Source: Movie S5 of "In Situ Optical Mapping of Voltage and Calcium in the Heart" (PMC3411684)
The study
The authors build an imaging system with one fast camera and switched LEDs, and test whether two fluorescent dyes can be used to map electrical activity and calcium in the rat heart, both isolated and in the living animal.

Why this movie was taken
It belongs to the final experiments, in which the blood-perfused heart of an anaesthetised, open-chest male Sprague-Dawley rat was loaded with both dyes. The ventricles are filmed in sinus rhythm, on cardiopulmonary bypass. Left panel, "Voltage": di-4-ANBDQPQ, reporting membrane voltage (red excitation). Right panel, "Calcium": rhod-2(AM), reporting intracellular calcium (green excitation). Both show the same heart as normalized fluorescence in false colour, apparently blue low to red high (no colour bar in the frames); uniform dark blue surrounds the heart. Blebbistatin was given to reduce contraction, but some motion remains. The camera ran at 510 or 530 frames per second, alternating between dyes; playback speed is not stated, and no clock or scale bar is visible.

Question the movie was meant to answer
How do the voltage and calcium signals change over the ventricles during sinus rhythm, and how do they relate in time and place?

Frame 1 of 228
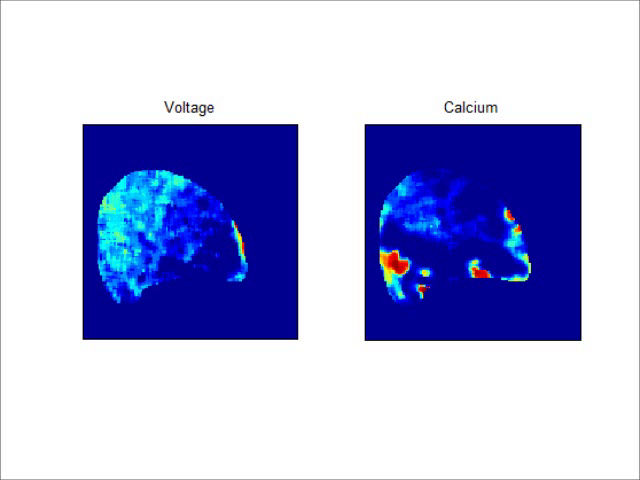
The ventricles of a living rat heart are being filmed as sheets of electrically coupled myocytes, fed by blood and driven by the animal's own sinus node. In each normal beat, the impulse reaches the ventricles through the His-Purkinje network and passes between myocytes through gap junctions. Sodium entry depolarises each cell, L-type channels then admit calcium, and this triggers ryanodine receptors to release much more from the sarcoplasmic reticulum. Rat action potentials are brief, and SERCA and sodium-calcium exchange clear calcium more slowly, so calcium should rise after voltage and outlast it. Blebbistatin blocks myosin downstream of calcium, leaving this coupling largely intact. The two dyes test whether that sequence can be read in situ.

Most of the myocardium now appears to be at or near rest: rhod-2 is low over the broad ventricular surface, and di-4-ANBDQPQ is low to intermediate, somewhat higher on one flank. Low calcium argues against late repolarisation, when calcium should still be raised, so that voltage gradient is either baseline unevenness or the first hint of depolarisation. The intense calcium patches along the margins lack matching voltage signals in most places; residual motion or uneven normalization probably explains them better than local calcium release.

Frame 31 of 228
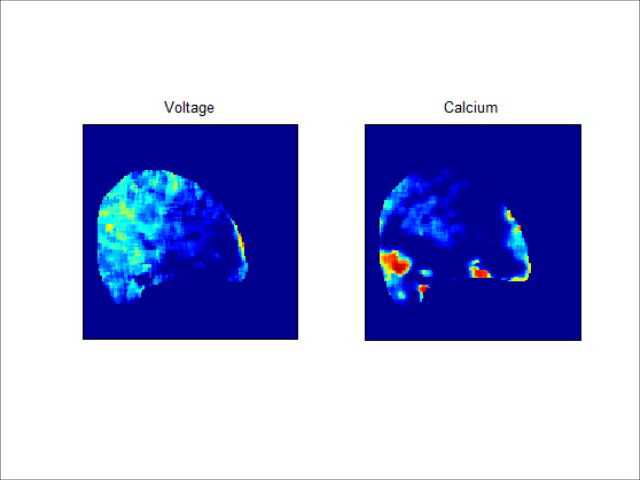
The ventricles stay in diastole for most of this interval, with no excitation wave crossing them. Di-4-ANBDQPQ holds nearly flat on the already brighter flank until about frame 25, as expected of myocytes held at rest by inward-rectifier potassium current, then lifts slightly and patchily there in the last steps; no front forms or spreads. A flat stretch followed by a small rise fits steady baseline drift poorly, so this could be the foot of an upstroke, stretched by filtering and by averaging through the wall, or just noise and slight movement as the chambers fill. The gradient already present in the first frame did not grow while the signal was flat, so it was probably uneven baseline rather than depolarisation.

Rhod-2 stays low over most of the myocardium, so no calcium transient has been triggered. The marginal patches keep their places and dim a little. That could include the last of calcium removal by SERCA and sodium-calcium exchange, but fixed patches confined to the edges still favour motion or normalization, since calcium waves would be expected to travel or die away.

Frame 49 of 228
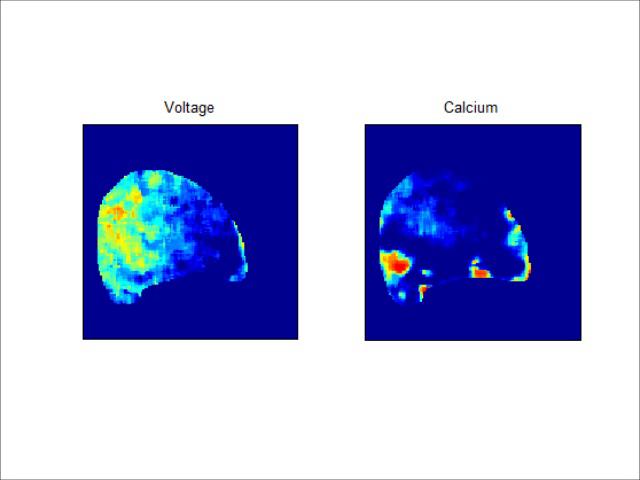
The myocardium of the brighter flank is now probably beginning to depolarise. Di-4-ANBDQPQ climbs steadily there from intermediate to fairly high, and a weaker rise extends toward the middle of the ventricles while the opposite flank stays near rest. A sustained, spatially coherent rise continuing from the slight lift at the end of the last interval looks less like noise and more like excitation; filtering plus signal averaged through the wall's depth can stretch a millisecond upstroke. Rather than a sharp travelling front, the flank brightens broadly, as might happen if Purkinje-fed excitation breaks through to the epicardium there over a wide area.

Rhod-2 barely changes over that same muscle, which would fit the short delay before L-type entry triggers sarcoplasmic reticulum release. Slow drift or motion remains possible; a calcium rise following on this flank would argue for excitation. The bright voltage rim on the far edge fades meanwhile, more likely motion than repolarisation.

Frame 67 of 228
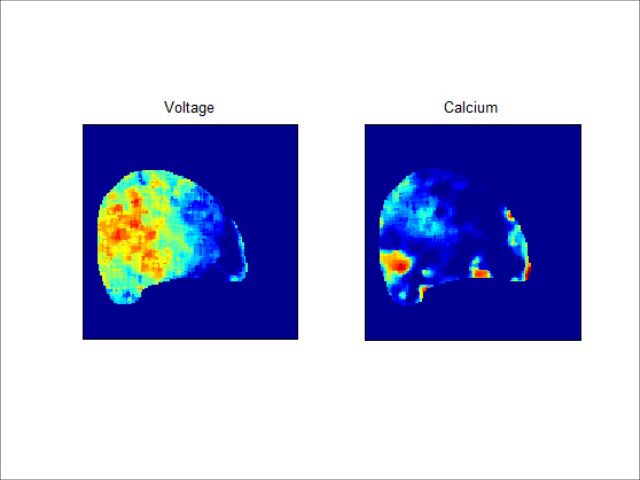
Depolarisation is now spreading through the ventricular muscle. Di-4-ANBDQPQ keeps climbing on the early flank, where much of the tissue is now high, and the intermediate zone has advanced past the middle of the ventricles, leaving the far flank low with only a slight rise. This directional advance strengthens the case for excitation over drift and refines my earlier picture of broad brightening without a front: a blurred boundary is moving across. Depolarised myocytes are probably bringing their neighbours to sodium-channel threshold through gap junctions, perhaps helped by Purkinje-fed breakthroughs arriving at different times.

Rhod-2 begins a weak, steady rise over the upper early flank and central ventricle, within muscle where voltage rose first. That is the lagging calcium signal I was looking for, consistent with L-type entry starting to trigger sarcoplasmic reticulum release, though it is small enough that motion could contribute. The intense marginal patches hardly change, so they still look unrelated to this beat.

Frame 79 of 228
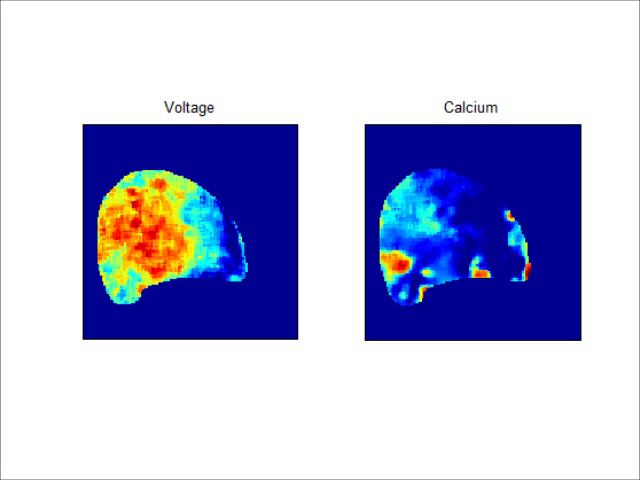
Excitation is now taking in most of the imaged ventricular muscle, and calcium release is beginning behind it. Di-4-ANBDQPQ becomes high over the early flank and central ventricle, while the intermediate zone pushes well into the far flank, leaving only its outermost strip near rest. The steady advance in the same direction supports cell-to-cell spread of depolarisation, though staggered Purkinje breakthroughs could look similar.

Rhod-2 strengthens over the upper early flank and centre and starts to rise in the lower central muscle, yet stays low on the far flank where voltage is already climbing. Calcium thus follows voltage in place as well as time, as expected if each myocyte must depolarise before L-type entry opens its ryanodine receptors. This makes motion a less likely sole cause of the earlier weak rise.

Near the lower end of the early flank, voltage slips slightly beside a fixed calcium patch; motion is likelier there than early repolarisation.

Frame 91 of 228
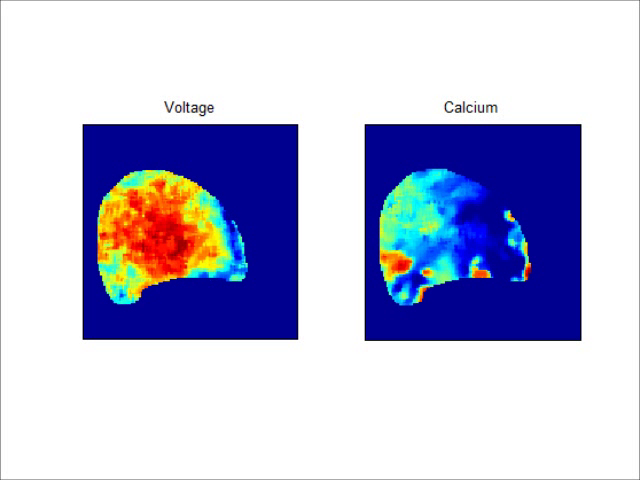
Nearly all of the imaged ventricular muscle is now depolarised, and the calcium transient is developing behind it. Di-4-ANBDQPQ rises to fairly high across most of the far flank, leaving mainly its outer strip low. The strongest signal now sits in the central ventricle, while the early flank has nearly stopped climbing. That muscle has probably finished its upstroke and is near its action-potential peak, with no clear repolarisation yet.

Rhod-2 climbs to intermediate over the upper early flank, and its rise spreads over the upper margin and joins the lower central area. Most of the far flank stays low despite its strong voltage rise, so the calcium boundary trails well behind the voltage boundary. Calcium is still rising where voltage has levelled off, which fits sarcoplasmic reticulum release continuing to outpace SERCA and sodium-calcium exchange, although rhod-2's binding kinetics could add to the lag. The lower central rise began somewhat apart from the upper one, perhaps reflecting a separate Purkinje-fed breakthrough or uneven dye signal.

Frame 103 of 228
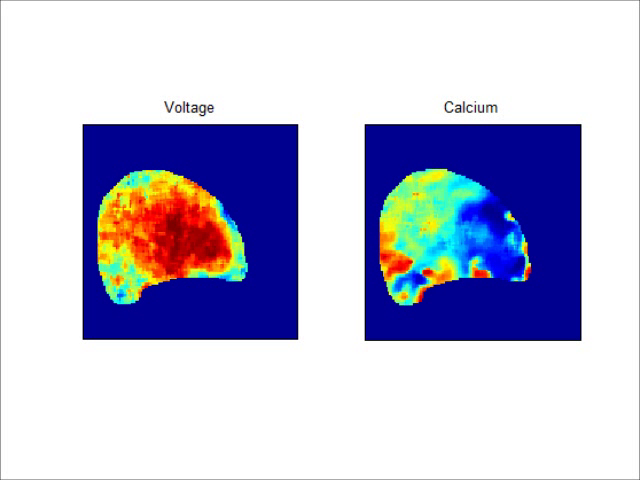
Most of the far flank is now reaching its action-potential peak and the outermost strip is still depolarising, while the muscle that fired first is probably starting to repolarise. Di-4-ANBDQPQ is strongest from the central ventricle into the far flank, and the outer strip has climbed only to intermediate or fairly high. On the early flank it slips modestly from its earlier high. Rat epicardial myocytes are known to repolarise early through a large transient outward potassium current (PMC2862027), so a decline beginning where excitation began makes sense, although motion could add to it.

Calcium keeps rising in that same early muscle, so the two dyes now move in opposite directions there. A shared motion artefact would not readily produce this; sarcoplasmic reticulum release still exceeding removal would. Rhod-2 becomes intermediate or higher across roughly the early half of the ventricles and the lower central muscle. The inner far flank has just begun a weak rise, well after its voltage upstroke, extending the calcium lag to late-activated tissue.

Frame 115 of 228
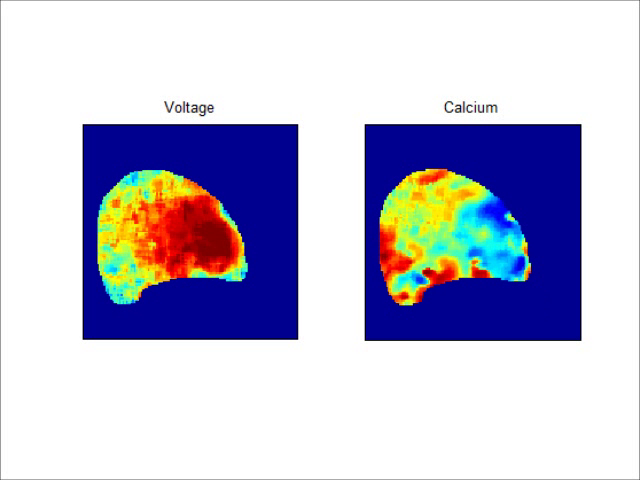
Repolarisation is now following excitation across the ventricles. Di-4-ANBDQPQ falls to intermediate over most of the early flank, and the decline reaches toward the central ventricle, while the highest voltage shifts deeper into the far flank. That continued, ordered fall strengthens the case for real recovery: outward potassium current now probably outweighs inward calcium current in the muscle that fired first. Because recovery broadly repeats the activation order, activation delay seems to outweigh any opposing difference in action-potential duration here.

Rhod-2 still climbs to fairly high in this repolarising muscle, so cytosolic calcium has outlasted the voltage peak, with no net removal visible yet. Its rise now covers most of the far flank, at a lower level, leaving low pockets near the outer edge. Calcium release is thus following into late-activated muscle. Several marginal patches on the early flank and lower centre enlarge with the transient, so I was too quick to call them unrelated to this beat; uneven normalization may be exaggerating a real calcium signal.

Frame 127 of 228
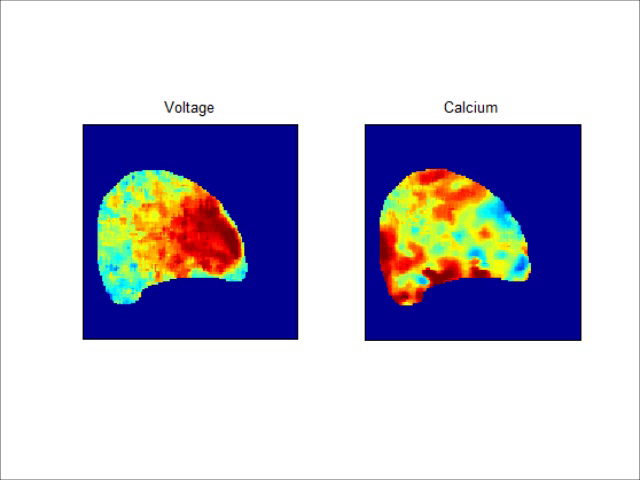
The ventricles are now recovering electrically from the early flank inward, while calcium release catches up in the last-activated muscle. Di-4-ANBDQPQ falls to low or intermediate on the early flank and drops through the central ventricle, leaving the highest voltage confined to the far flank, with its peak nearer the outer edge. This recovery, still in activation order, probably reflects potassium efflux outweighing the waning L-type calcium current.

Rhod-2 climbs to high over the upper central muscle even as its voltage falls, so calcium there still outlasts the electrical peak. The far flank rises to intermediate and its low pockets shrink, bringing the lagging transient to nearly all the imaged muscle.

On the upper outer early flank, however, rhod-2 has stopped rising and slips slightly. SERCA and sodium-calcium exchange may be starting to outpace release where the beat began, but the lower patch on that flank still intensifies, so motion or uneven normalization could also explain this small dip.

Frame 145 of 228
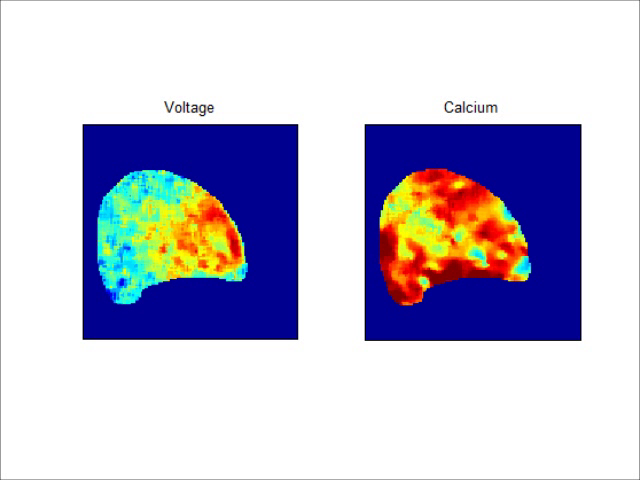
The last-activated muscle is now starting to repolarise as well, while the calcium transient nears its fullest extent. Di-4-ANBDQPQ falls steadily through the inner far flank to intermediate or fairly high and more slowly along the outer border, which keeps the highest voltage in patches; the early flank is low to intermediate and falls more slowly than the inner far flank, as expected nearer rest.

Rhod-2 meanwhile climbs to high over the upper centre, lower margin and much of the far flank, where the two dyes now move in opposite directions, as they did earlier in the first-activated muscle. Sarcoplasmic reticulum release triggered during the brief rat action potential probably still exceeds removal there, though rhod-2's binding kinetics may delay the apparent peak.

The upper outer early flank edges up again, so the small dip I took as possible calcium removal was probably noise or motion. At the far lower tip, voltage holds at an intermediate level it had already reached several steps earlier, and calcium stays below that of its neighbours. That muscle seems to have been excited, but a weak or moving edge signal may hide its recovery and blunt its transient.

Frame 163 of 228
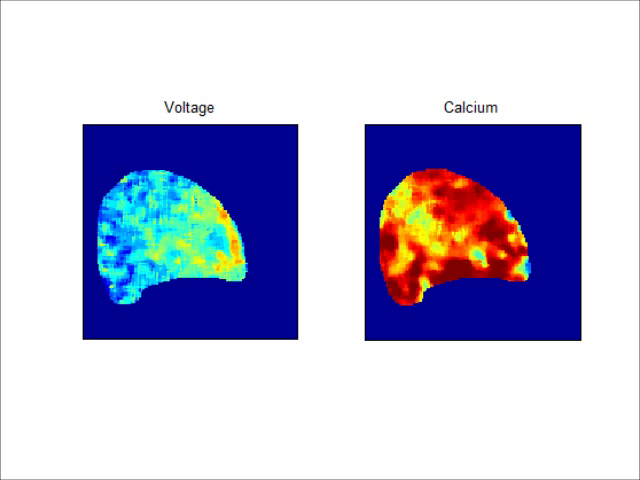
The ventricles are now largely repolarised while their calcium transient is still near its height, so the two signals are at their most separated so far. Di-4-ANBDQPQ falls steadily through the central ventricle and most of the far flank, reaching low on the early flank and leaving only the far outer border fairly high. Potassium efflux is probably finishing recovery in the order that excitation arrived.

Rhod-2 still edges up over the upper centre, far flank and lower margin, but much of the early flank is close to levelling off, and its fixed patch dims slightly. The dimming falls mainly on muscle that was already bright at rest, which points to motion or normalization more than to removal by SERCA and sodium-calcium exchange overtaking release; no decay front is visible.

At the far lower tip, voltage barely changes while its neighbours fall steeply, and the low-calcium pocket shrinks. The calcium rise shows that this edge shares in the beat, so its missing recovery is more likely an edge or motion effect than very late activation.

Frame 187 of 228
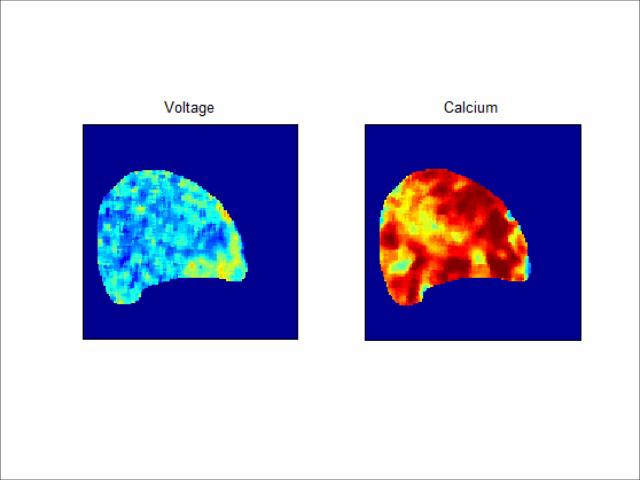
The ventricles are finishing repolarisation while calcium stays near its height. Di-4-ANBDQPQ falls to low through the centre and most of the far flank, leaving it intermediate along the outer border and lower far corner. The outer border was excited late and is still falling, which fits late recovery. The lower far corner stops falling and turns slightly upward, which late recovery alone does not explain; motion of that edge is likelier. The lower early flank also edges up slightly, more likely baseline drift or motion than a new upstroke, since no front spreads from it.

Rhod-2 dims progressively over the lower early flank and parts of the lower margin, yet intensifies over the upper far flank, so the surface as a whole hardly changes. The strongest dimming centres on the patches that were bright at rest, where muscle that should be loaded now looks darker than its surroundings. That favours residual contraction or uneven normalization over SERCA and sodium-calcium exchange emptying this tissue first. A slight dip on the upper outer early flank could include real removal, but it is too small to call a decay. Most muscle remains calcium-loaded after its voltage has recovered.

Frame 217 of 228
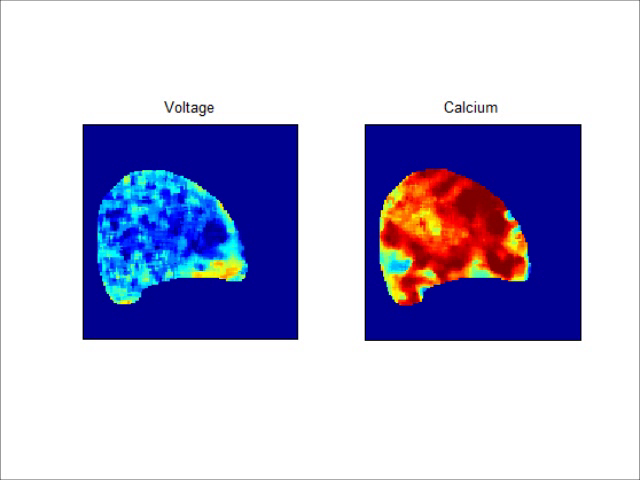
Almost all the imaged ventricular muscle has returned to near its resting potential, yet it stays loaded with calcium. Di-4-ANBDQPQ falls further through the centre and inner far flank, probably as inward-rectifier potassium current completes repolarisation. The lower far corner instead brightens in a narrow band. Late recovery alone should make it fade, so residual contraction shifting the edge is a likelier cause than prolonged depolarisation.

Rhod-2 remains highest over the upper far flank and creeps up again across the upper early flank and centre, while the dim patches on the lower early flank and lower margin deepen and widen. Removal by SERCA and sodium-calcium exchange should lower calcium broadly, starting in the early muscle; instead much of that muscle brightens while the fixed patches darken. Motion or uneven normalization, with calcium-driven shortening not fully blocked by blebbistatin, probably explains much of the dimming. The transient's general decline is not yet visible; the slow late rise could also include dye kinetics or drift.

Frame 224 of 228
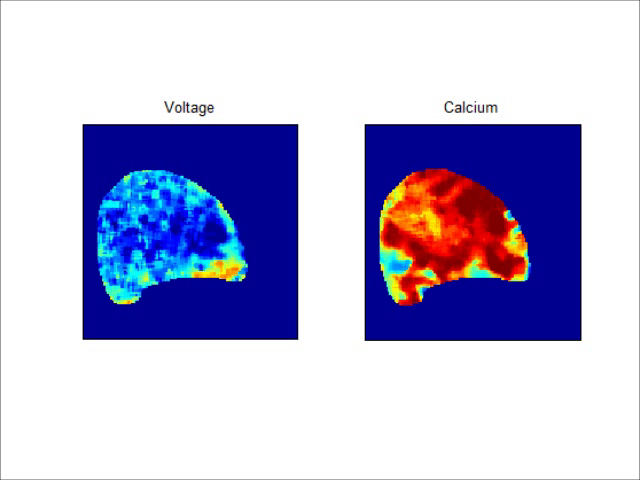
The ventricular muscle is now electrically recovered but still calcium-loaded, and little else changes over this short interval. Di-4-ANBDQPQ settles slightly lower through the centre and inner far flank, as expected when inward-rectifier potassium current holds myocytes near rest. No new front appears, so the next beat has not visibly begun. The band at the lower far corner brightens a little more without spreading, which still points to residual edge motion rather than delayed repolarisation.

Rhod-2 stays high over most of the muscle, with its maximum still on the upper far flank. The upper early flank and centre continue their slow rise, while the fixed patches on the lower early flank and lower margin dim further, so the overall signal is level. Release triggered by a finished action potential should be waning by now, so this late rise probably owes more to drift, motion or dye kinetics than to fresh calcium, and the confined dimming still does not show general removal. This near-plateau fits calcium outlasting voltage; its broad decay has yet to appear.

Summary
Ventricular myocytes pass depolarisation to one another through gap junctions, and each action potential triggers sarcoplasmic reticulum calcium release. The movie follows one sinus beat; playback speed is unknown, so times are frame numbers, and a new map appears only about every six frames. The muscle is near rest until about frame 25. Di-4-ANBDQPQ begins to lift on one flank near frame 31 and clearly rises there by 49. Half the surface has passed half-rise by 67 and about 90% by 91; the outermost far strip peaks only near 115–127. Repolarisation follows in the same order, from about frame 103 on the early flank, reaching most of the far flank by 163–187. Rhod-2 begins a weak rise in early muscle near frame 67, spreads into the far flank by 103–115, and is high almost everywhere by 163. By frame 224 voltage is near rest over most of the muscle, yet calcium remains high. L-type entry and ryanodine-receptor release probably drive the rise, with SERCA and sodium-calcium exchange removing calcium more slowly. The general calcium decline and the next beat are not seen.

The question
The movie answers the question partly. Both signals cross the ventricles from the early flank to the far flank, and calcium reaches half-rise after voltage over essentially all the measurable surface, by a median of about 41 frames (seven maps). Frame 67 shows high voltage with little calcium; frame 115 shows peak voltage on the far flank while calcium there is still low to intermediate and the early flank is already repolarising under rising calcium; frames 163 and 224 show recovered voltage beneath high calcium. Opposite changes in the two dyes are hard to attribute to a shared motion artefact, and the same study's isolated-heart movie shows the same order, followed there by a slow calcium decline. If the maps are consecutive at half the camera rate, each step is near 3.8 ms, but the movie does not establish this. The voltage rise takes about eight maps, so upstrokes are smoothed and true upstroke speed is lost. True amplitudes and calcium decay cannot be read, and marginal signals are unreliable. Normalized fluorescence also prevents comparing calcium concentrations between regions.

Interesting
Recovery repeats activation order (frames 67, 115, 163) but is less spread out: half-rise moves from about frame 52 to 93 across the ventricles, half-recovery only from about 139 to 158. Action potentials therefore look shorter in late-activated muscle, though the size of this difference depends on the baseline used. In paced rat hearts, electrotonic coupling shortens late action potentials and evens out recovery (PMC3792354), which could act here. I am moderately confident; epicardial electrodes and pacing from the far flank would test whether the gradient reverses.

The calcium lag shrinks from about 48 frames in early muscle to 36 in late muscle. Rat hearts can have a shorter voltage-to-calcium delay at the apex than at the base (PMC6876868), but this view's orientation is not given and dye kinetics or smoothing could contribute. Confidence is low; pacing from several sites would separate regional coupling from activation order.

Calcium patches on the lower early flank and lower margin are bright at rest (frame 1), but much of them ends dim while surrounding muscle is loaded (frame 224). Motion or normalization is the likeliest cause; local abnormal calcium handling is possible, with low confidence. Ratiometric calcium imaging, motion tracking and more blebbistatin would separate these.

A voltage band at the lower far corner rises with the beat, partly recovers by about frame 180, then brightens again (frame 224) while neighbouring muscle is near rest. It could be delayed repolarisation, for example from local ischaemia, but late brightening without spread favours motion. I am unsure; a monophasic action-potential electrode there, with several beats recorded, would show whether the tissue truly stays depolarised.

